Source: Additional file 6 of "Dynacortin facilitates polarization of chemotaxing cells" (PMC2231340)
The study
Dynacortin is found in the cell cortex and in actin-rich protrusions. The authors deplete it by expressing a hairpin construct (dynhp), then test what it does in chemotaxis, cell shape and actin assembly.

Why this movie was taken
It shows the depleted cells in the Ax2 wild-type background (Ax2:dynhp; no dynacortin detectable by Western blot). Ax2 control cells with the empty vector were filmed separately in the same way. Cells were starved, pulsed with cAMP for several hours, then exposed to a needle (micropipette) releasing 1 µM cAMP; it enters from the left in the first frame. Single-panel differential interference contrast, 40× objective, no fluorescent marker. One frame every 5 s; the methods give 20 min recordings. No clock or scale bar is printed; the methods imply about 0.31 µm per pixel, if this file was not rescaled.

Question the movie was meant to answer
How do cells lacking dynacortin behave near a cAMP source, in shape, protrusions and movement relative to the needle?

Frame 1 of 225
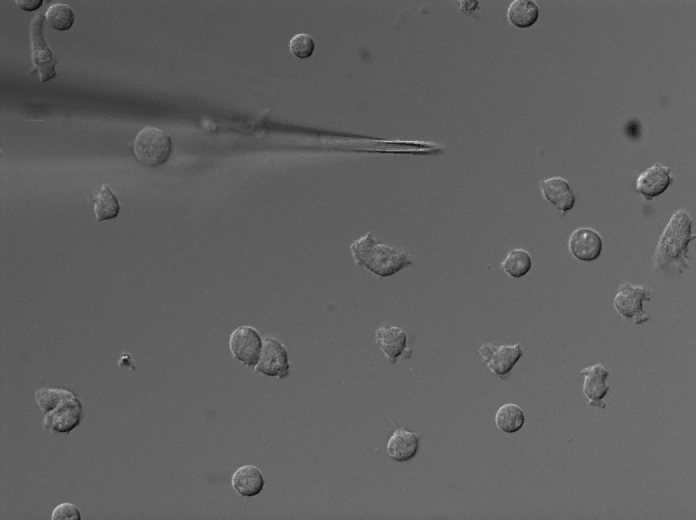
These are starved, cAMP-pulsed Dictyostelium amoebae, lying mostly as separate cells around a needle that supplies the attractant their own signalling relays would normally provide during aggregation. In wild-type cells, cAMP binds the receptor cAR1 and, through heterotrimeric G proteins and Ras/PI3K signalling, biases Arp2/3-driven actin assembly toward the source, while myosin II contracts the rear and sides. Dynacortin cross-links actin in the cortex and protrusions, so its loss could change how firmly the cortex resists deformation, or how new actin is organised into a pseudopod. The film asks whether depleted cells can still polarise and climb the gradient.

At this moment the population shows no shared orientation toward the needle tip. Many cells are smooth and round, mostly 8–12 µm across if the scale holds, suggesting little protrusive activity or weak adhesion. Others push out short, ragged protrusions on more than one side, and one below the tip carries thin, filopodium-like spikes. Only a few, such as those near the upper left and right margins, are clearly elongated. The cortex can therefore still build protrusions, but a single frame cannot show whether the gradient has reached these cells, or whether the compact shapes reflect dynacortin loss, incomplete development or an early response.

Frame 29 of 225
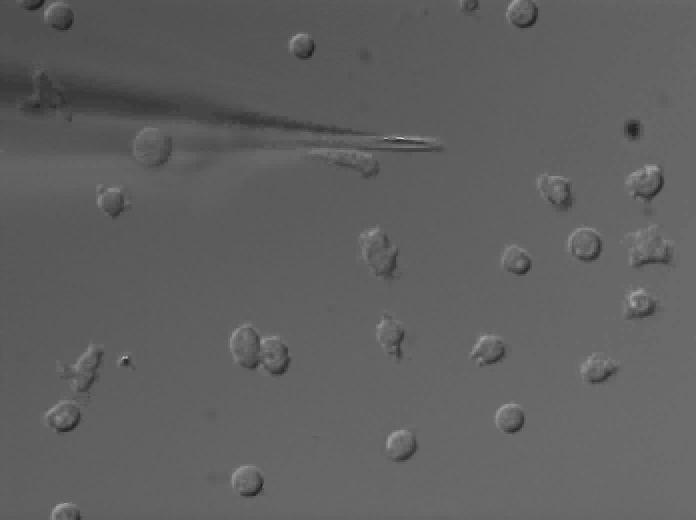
Over these 140 s a minority of the depleted cells begin to act on the gradient, so losing dynacortin has not abolished polarity or motility. The clearest is a slender cell that comes out from under the needle shaft and crawls along it toward the tip, covering about 35 µm, or roughly 15 µm/min if the scale holds. At the far lower left, one of two touching cells elongates and pulls away, broadly toward the needle. The cell below the tip gives up its sideways spread and realigns its long axis toward the tip, with almost no net travel.

The response is uneven: the long cell at the right margin shifts several micrometres toward the needle, but broadens into a flat, ragged shape. Its neighbours keep swapping short protrusions, gaining little ground. Competing pseudopods probably persist there, through weak polarity or a shallow gradient; without the control film, I cannot assign this to dynacortin loss. The smooth round cells stay put, suggesting they are poorly responsive or poorly attached.

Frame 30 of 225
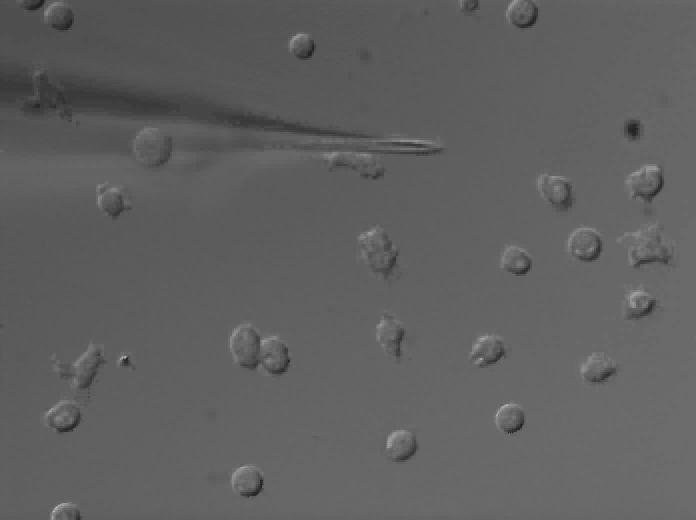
The slender cell beside the needle is completing the rear-release half of a crawling step. Its thin tail pulls in by roughly 6 µm in 5 s, while its front advances only about 2 µm toward the tip, if the scale holds, so the cell shortens and bunches into two lobes. Loss of rear adhesion followed by myosin II-driven contraction probably powers this. Front and rear are therefore still functionally distinct in this depleted cell, although it advances in uneven steps.

Elsewhere, actin assembly produces protrusion without useful displacement. The ragged cell at the right margin pushes a thin projection a few micrometres toward the needle, but its body stays put. The lower-left cell lengthens a lateral projection away from the tip, consistent with competing protrusions. The elongated cell below the tip holds its alignment without advancing, and the round cells are unchanged.

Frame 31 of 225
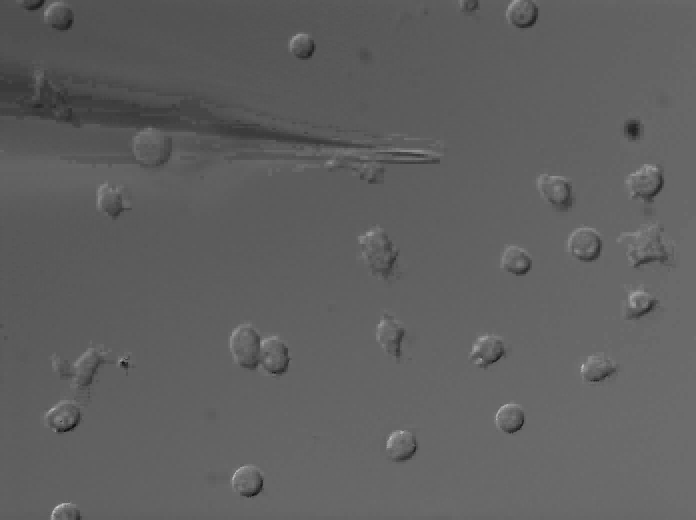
The source itself moves in this interval: the needle tip drops by about 3 µm toward the cells if the scale holds, so the gradient is being repositioned, probably slightly steepening for the cells below the tip. Those cells show no new protrusion or turn. Five seconds is short for that, although in wild-type cells Ras and actin responses to a cAMP change start within seconds. The shaft now overlaps the slender cell, so its apparent shortening cannot be read as further rear retraction.

The lower-left cell keeps its projection on the side away from the needle while extending an arm several micrometres on the opposite side, roughly needle-ward. Actin assembly is therefore still rapid without dynacortin, but two fronts compete and the body barely moves. The small cell below the shaft similarly reshapes its needle-facing edge into short knobs without travelling. The smooth round cells remain inactive.

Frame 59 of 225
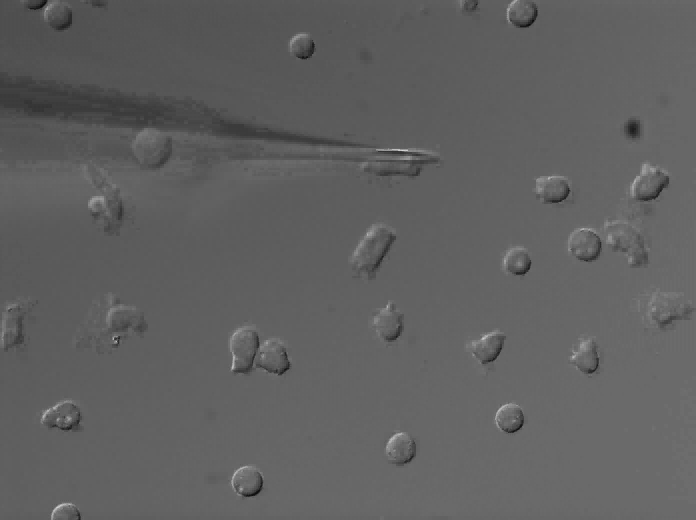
More of the depleted cells now turn actin assembly into net movement, though only some of it points at the source. The slender cell has travelled roughly 12 µm along the shaft and lies stretched just behind the tip, so a cell lacking dynacortin can reach the attractant. The lower-left cell resolves its two competing fronts and crawls about 20 µm needle-ward, flattening into a broad shape on the way and then drawing in to a compact body with several short lobes. The faint patch behind it is where it lay before, not yet redrawn, rather than a trailing sheet. The cell below the tip first rounds up, then re-elongates with a smooth front facing the tip and a ragged rear, still gaining almost no ground. Polarity is probably being rebuilt repeatedly rather than held.

Other cells move off-axis. An elongated cell crawls out from under the shaft, not straight toward the tip, and overlaps a small neighbour, perhaps through cell-cell adhesion. On the right, one ragged cell moves about 8 µm needle-ward, while another flattens and shifts away. The smooth round cells stay inert, so even after nearly 5 min the response remains patchy.

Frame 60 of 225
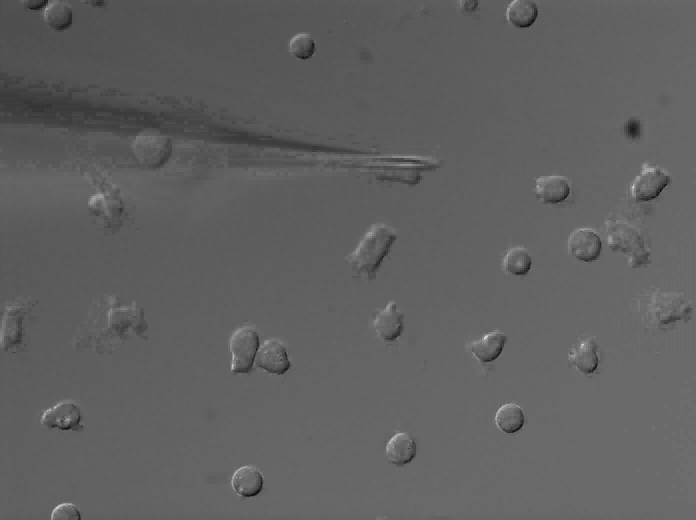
The source moves again: the needle tip drops roughly 2 µm toward the cells if the scale holds, continuing a drop begun one frame earlier and probably raising cAMP for those below it. The slender cell at the tip shifts the same way by about the same amount, so the needle has probably pushed or dragged it; I would not count this as crawling. The shaft also hides part of it, so its apparent shortening is not evidence of rear retraction.

Elsewhere the depleted cells mostly rework their edges. The lower-left cell changes its smooth needle-facing margin into small, separate projections without advancing, suggesting that actin assembly has broken into several local sites. The elongated cell below the tip keeps its front in place while its rear corner spreads slightly sideways, so its alignment persists but brings no travel. The round cells remain inert. Five seconds is too short to judge whether the closer source improves orientation.

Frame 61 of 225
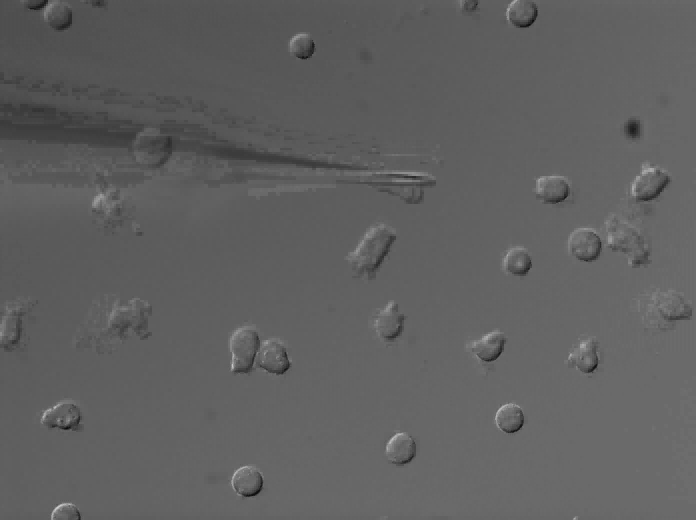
The source shifts again, and the lower-left depleted cell now consolidates its protrusions. The small projection farthest from the tip pulls in, while the side facing the tip swells into a lobe extending a few micrometres needle-ward. Actin assembly has probably shifted from several competing sites toward one favoured side. Its rear edge barely moves, so this is reshaping at the front, not a completed step.

The needle tip drops by about 5 µm if the scale holds, and the cell beneath it moves down with it while becoming more compact, again more consistent with pushing or dragging than chemotaxis. The cell under the shaft grows a thin projection away from the shaft, though the shaft now hides its opposite end and any retraction there.

The elongated cell below the tip keeps its alignment without advancing, although the source is closer, and the round cells stay inert. Any response to the repositioned gradient is not yet distinguishable from ongoing edge remodelling.

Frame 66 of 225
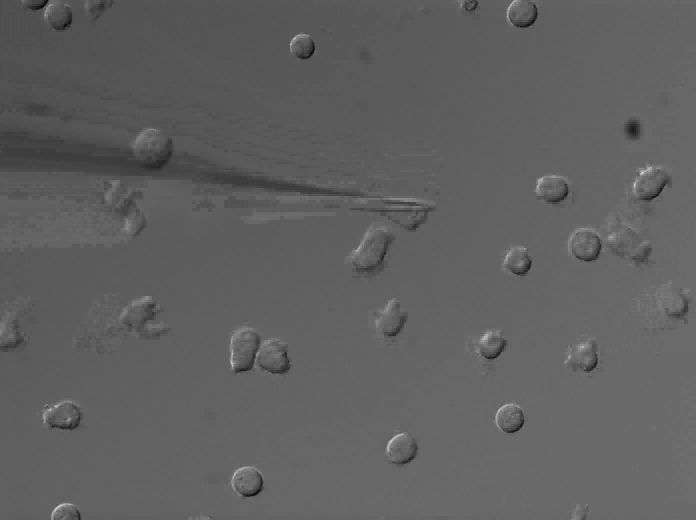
The depleted cells keep building protrusions quickly, but now the two most active ones divide that effort. Over 25 s, the thin projection from the cell under the shaft swells into a rounded lobe while the body narrows behind it. Cytoplasm has probably flowed into a site that began as local actin assembly, although a small overlapping neighbour cannot be excluded. This lobe points away from the shaft.

The lower-left cell advances only a few micrometres needle-ward, then carries two arms, one toward the needle and one sideways. That weakens my previous suggestion that it was consolidating on one favoured side.

The needle tip drops another 8 µm or so in steps, carrying the cell beneath it. The elongated cell just below becomes broader and rounder without advancing. To its right, one cell withdraws a side projection and becomes compact, while a previously smooth cell raises small bumps. Closer cAMP has produced no shared turn toward the tip.

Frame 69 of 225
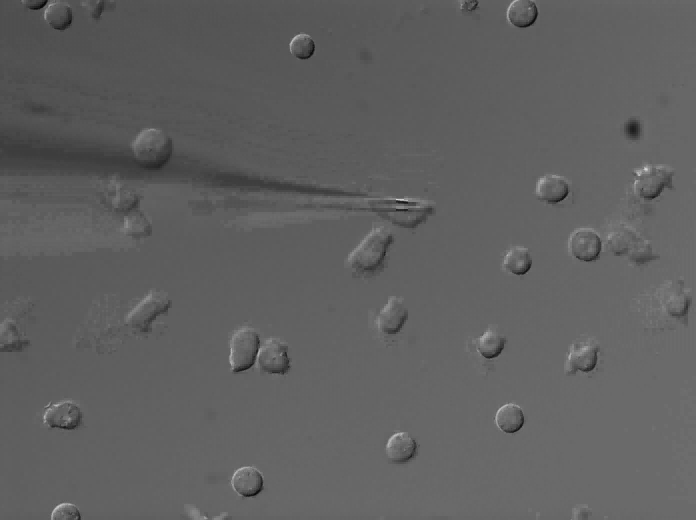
The lower-left cell resolves its split front. One arm thins and then disappears, mostly in the last 5 s, while the other advances roughly 4 µm, leaving a single elongated body. Actin assembly probably faded in the losing arm as cortical tension pulled it in and its contents fed the survivor. So this dynacortin-depleted cell can still let one protrusion win. The winner points between the tip and the shaft. My earlier "sideways" overstated the difference, since the lost arm also lay within a few tens of degrees of the tip direction, so this does not show that the gradient chose.

With the needle nearly still, the cell at its tip spreads into a smooth, rounded edge, and the elongated cell just below straightens without advancing. The lobe under the shaft stays sharply constricted from its body, making a separate neighbour more plausible. Ragged cells on the right push short projections away from the source, so orientation remains unshared.

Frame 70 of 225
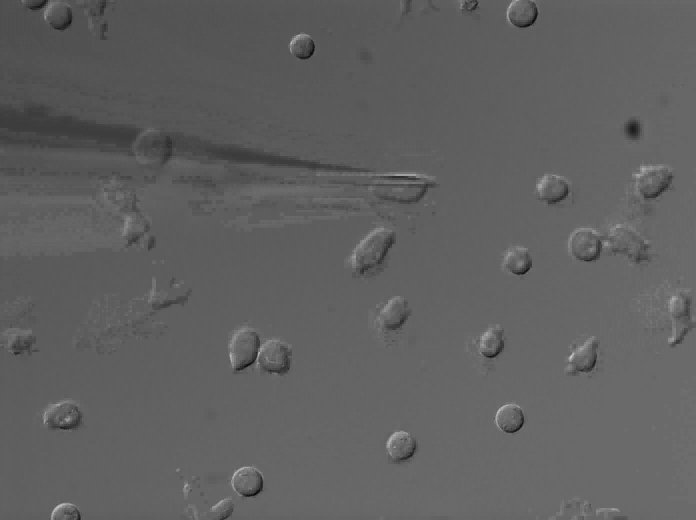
The depleted cells change too much here for one 5 s step. The lower-left cell relocates by about 10 µm, a cell at the bottom edge pushes its front in by about 11 µm and one at the top left by about 5 µm. For the lower-left cell that would mean over 100 µm/min if the scale holds, against about 10 µm/min for wild-type AX2 cells near a cAMP micropipette [PMC1325028]. Since several distant cells jump together, the recording probably skips some tens of seconds, and I would not calculate speeds across it.

Across that gap, the lower-left cell makes real progress, broadly needle-ward, but its single elongated body becomes a forked, partly redrawn outline with two arms. The protrusion that won earlier therefore did not stay a single front, which suggests that polarity lets the cell crawl without stably suppressing competing actin assembly.

The source lifts about 8 µm away, and the cell at the tip rises with it, supporting passive carriage. The elongated cell below keeps its alignment but barely advances. On the right, one cell extends a long, thin projection and another a tapered one, both not toward the source. Round cells remain inert.

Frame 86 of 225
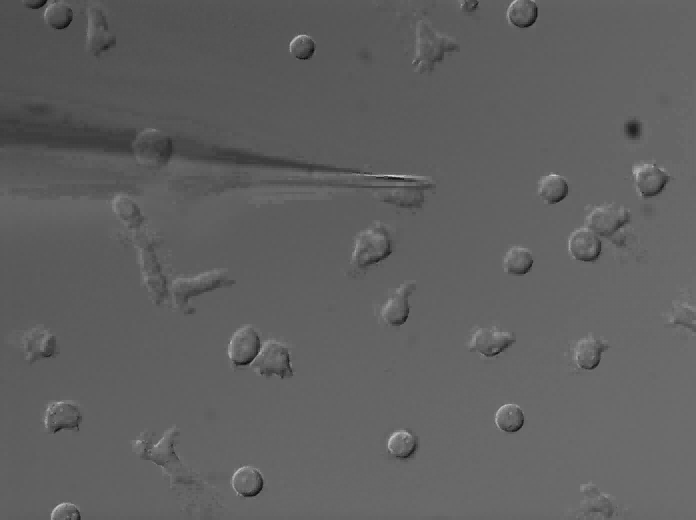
Several depleted cells now crawl while others only remodel, so motility survives without dynacortin but steering remains uneven. The lower-left cell, first forked into an L, shifts its mass into the arm extending broadly toward the tip, at roughly 9 µm/min if the scale holds. The cell under the shaft stretches away from it until its lower end meets the other's rear, keeping a rounded lobe, possibly a separate neighbour, at its upper end. This resembles the start of wild-type streaming, where cells relay cAMP and adhere head to tail, but chance contact is equally possible.

A broad, ragged cell enters from above, heading roughly needle-ward, while one at the bottom crawls toward the shaft rather than the tip. Below the tip, the elongated cell rounds up without advancing, while the one beneath extends a narrow needle-ward projection. Smooth round cells remain inert.

Fronts now advance by only about a micrometre per step, which supports reading the preceding jump as missing time rather than as a burst of speed.

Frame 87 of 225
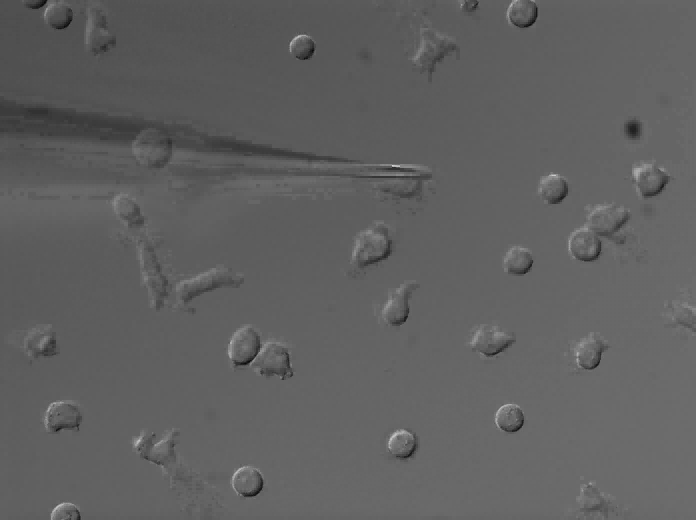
The lower-left depleted cell completes a coordinated step. Its front pushes about 3 µm farther, broadly toward the tip, while the side foot at its rear largely pulls in, turning an L-shaped body into a smooth, straight rod with a small speck behind it, probably a retraction remnant. Actin assembly at one end and rear release, probably driven by myosin II, are therefore well coupled in this cell, though 5 s says little about how long that lasts.

The cell under the shaft does not follow: its lower end creeps down slightly while a small gap opens to the rod's rear, favouring chance contact over streaming. Its connection to the rounded lobe fades further, strengthening the separate-neighbour reading.

The ragged cell above the tip sends a thin spike a few micrometres needle-ward as its upper edge draws in. The needle lifts about 3 µm and the cell at its tip rises too, again probably carried. Cells below the tip and round cells barely change.

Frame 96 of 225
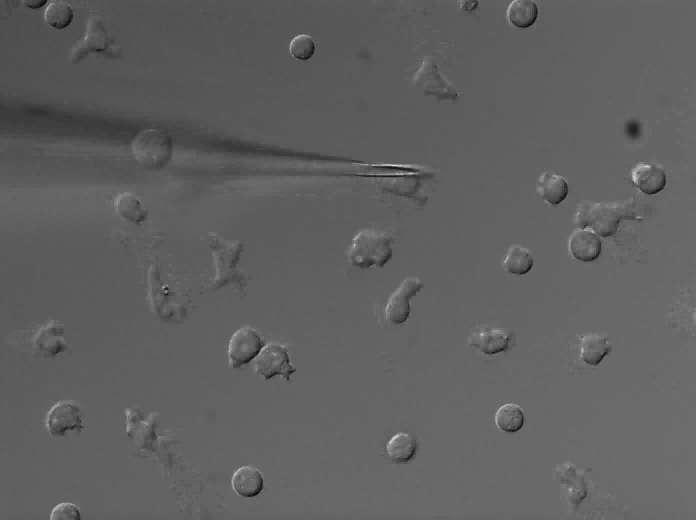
Front selection in the lower-left depleted cell proves short-lived. Its rod forks at the front, then a new arm grows roughly 60° off the tip direction, toward the shaft; the body pours into it while the old front and rear shrink to small feet. Local actin assembly has probably captured the cell from a front that was better aimed, so polarity here is strong enough to crawl but not to hold. The arm's exact onset is uncertain because the image refreshes abruptly.

The cell under the shaft retracts its upper end by roughly 10 µm and bends sideways, leaving the lobe behind: it is a separate cell, and the contact was not streaming.

Other cells do better. The ragged cell above the tip advances about 9 µm in 45 s, becoming a smooth triangle, and the bottom-right cell crawls broadly needle-ward. The bottom-left cell veers away from the tip. With the needle nearly still, the cell at the tip extends its own projection, away from the source. Two round cells on the right raise small lobes, so not all are inert.

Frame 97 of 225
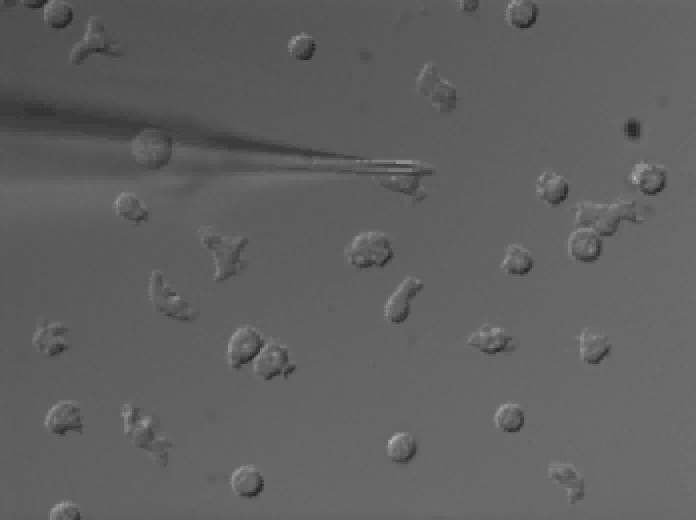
The lower-left depleted cell has rebuilt its polarity but not settled on one front. Its body now narrows to a tapered rear, and its broad leading end splits into two arms, one roughly needle-ward and the other away from the tip, toward the shaft. Actin assembly has probably divided between two sites while rear contraction tidies the old feet, so coordinated tail formation does not depend on a single winning front. The picture is fully redrawn here, so these changes may have built up over earlier frames and give no speeds.

The cell under the shaft is a smooth crescent whose lower end reaches sideways, with clear space between it and the round neighbour, confirming that they are separate. The cell above the tip is elongated, with a rounded, roughly needle-facing lobe at its front, so it still advances broad end first although its outline is less triangular than before. The bottom-right cell has a broader end toward the tip and a narrow tail, consistent with needle-ward crawling. The needle, the cell at its tip and most round cells barely change.

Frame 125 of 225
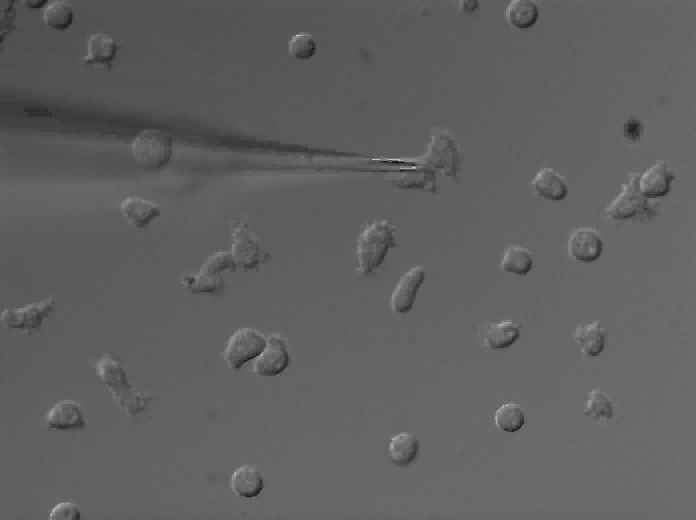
The depleted cell above the tip completes a true chemotactic approach: with the needle almost still, it crawls about 16 µm in 90 s (roughly 11 µm/min if the scale holds), then stays and spreads over the tip. Its broad front and narrow rear persist through the run. Dynacortin is therefore not essential for sustained polarity or for stopping at the source.

Others migrate without sharing that aim. The bottom-right cell travels about as fast but roughly 45° off, the bottom-left cell veers farther off, and a ragged cell on the right leaves its round neighbour for another, away from the tip. The forked lower-left cell swings its front toward the shaft, then back, gaining little; the crescent cell crawls about 14 µm needle-ward and meets its rear. Such contact could reflect local cAMP relay or chance.

Below the tip, both elongated cells align roughly with the source, yet barely advance, so orientation and traction or rear release may be poorly coupled there. Most round cells stay inert.

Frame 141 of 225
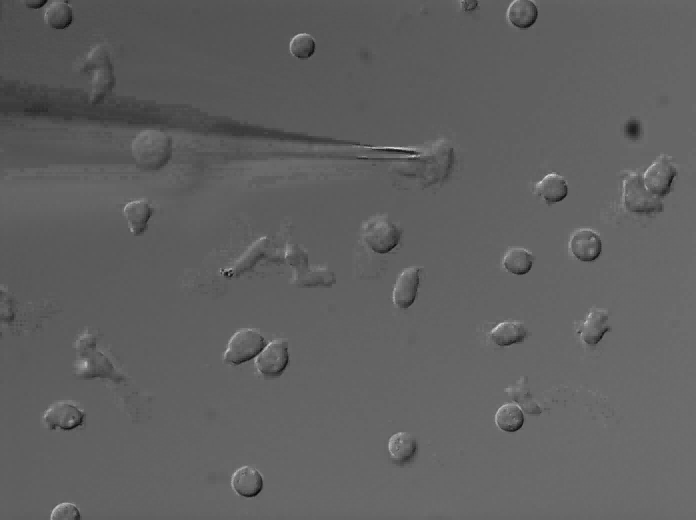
The two left-centre depleted cells that met end to end now travel as a pair, which makes chance contact less likely than I suggested. The follower straightens from a crescent into a smooth rod with one persistent tail, advancing its rear about 15 µm in 80 s if the scale holds, its front staying against or close to the leader's rear. Head-to-tail adhesion or cAMP relay could couple them. The leader gets closer to the source but off-axis: its front splits, and the arm bending away from the tip wins over the needle-ward one.

At lower right, a small ragged cell elongates and crawls fast, poorly aimed, into a round neighbour, stalls there, then raises a projection roughly needle-ward. Contact probably blocked its old front. The far-left cell leaves the field, away from the tip.

Below the tip, the upper elongated cell rounds up again after shifting only a few micrometres, while the lower one holds alignment without travel. The needle's late lift is too recent to explain these changes.

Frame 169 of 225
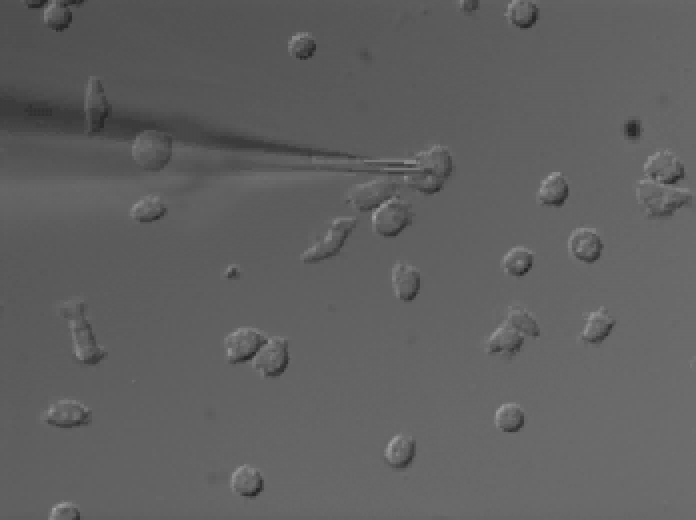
The two depleted cells that travelled as a pair now climb to the source, giving the clearest chemotaxis since the cell that settled over the tip. The leader gives up its off-axis front, turns needle-ward and squeezes up beside the cell below the tip, covering about 32 µm in 140 s (roughly 14 µm/min if the scale holds). The follower covers about 26 µm. A gap opens behind the leader early on, yet the follower keeps its heading and regains contact, so continuous adhesion is not what steers it; relayed cAMP or the needle's gradient could. Its shrinking tail lets go of the speck it had been dragging, which stays behind on the glass, so its rear releases cleanly.

At lower right, the stalled cell follows its new projection about 20 µm, roughly needle-ward, until it meets another neighbour. The small cell under the shaft swings its axis toward the tip but barely travels, and the far-left cells remain off-aim. Without dynacortin, fronts can therefore be re-aimed by cue, though unevenly; most round cells stay put.

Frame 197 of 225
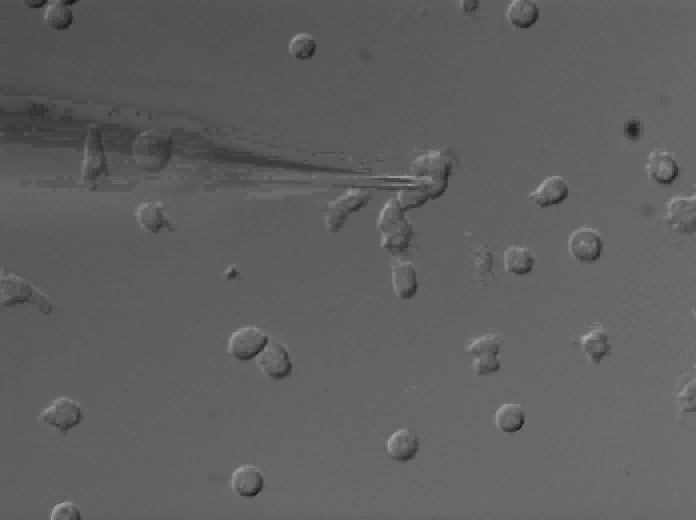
The depleted cells beside the tip begin to form a chain, the closest thing yet to wild-type head-to-tail streaming. The leader crawls about 15 µm in 140 s if the scale holds, joining the cluster at the tip and stretching against it. The cell below then elongates, its narrow upper end meeting the leader's rear and its ragged base nearly touching the still stationary lower cell. Relayed cAMP and adhesion could organise this, but crowding at the source would look similar. The follower loses contact with the leader yet advances about 11 µm to just behind the tip, so its steering does not require that contact.

Farther away, aim remains mixed. One cell of the lower-right pair, probably the one that had re-aimed after its collision, crawls roughly 23 µm needle-ward, while its partner becomes two-lobed with a narrow waist, probably from competing protrusions. At far left, one cell stretches out and leaves away from the tip, and another crawls off-axis under the shaft. The needle's late drop is too recent to explain this. Most round cells stay put.

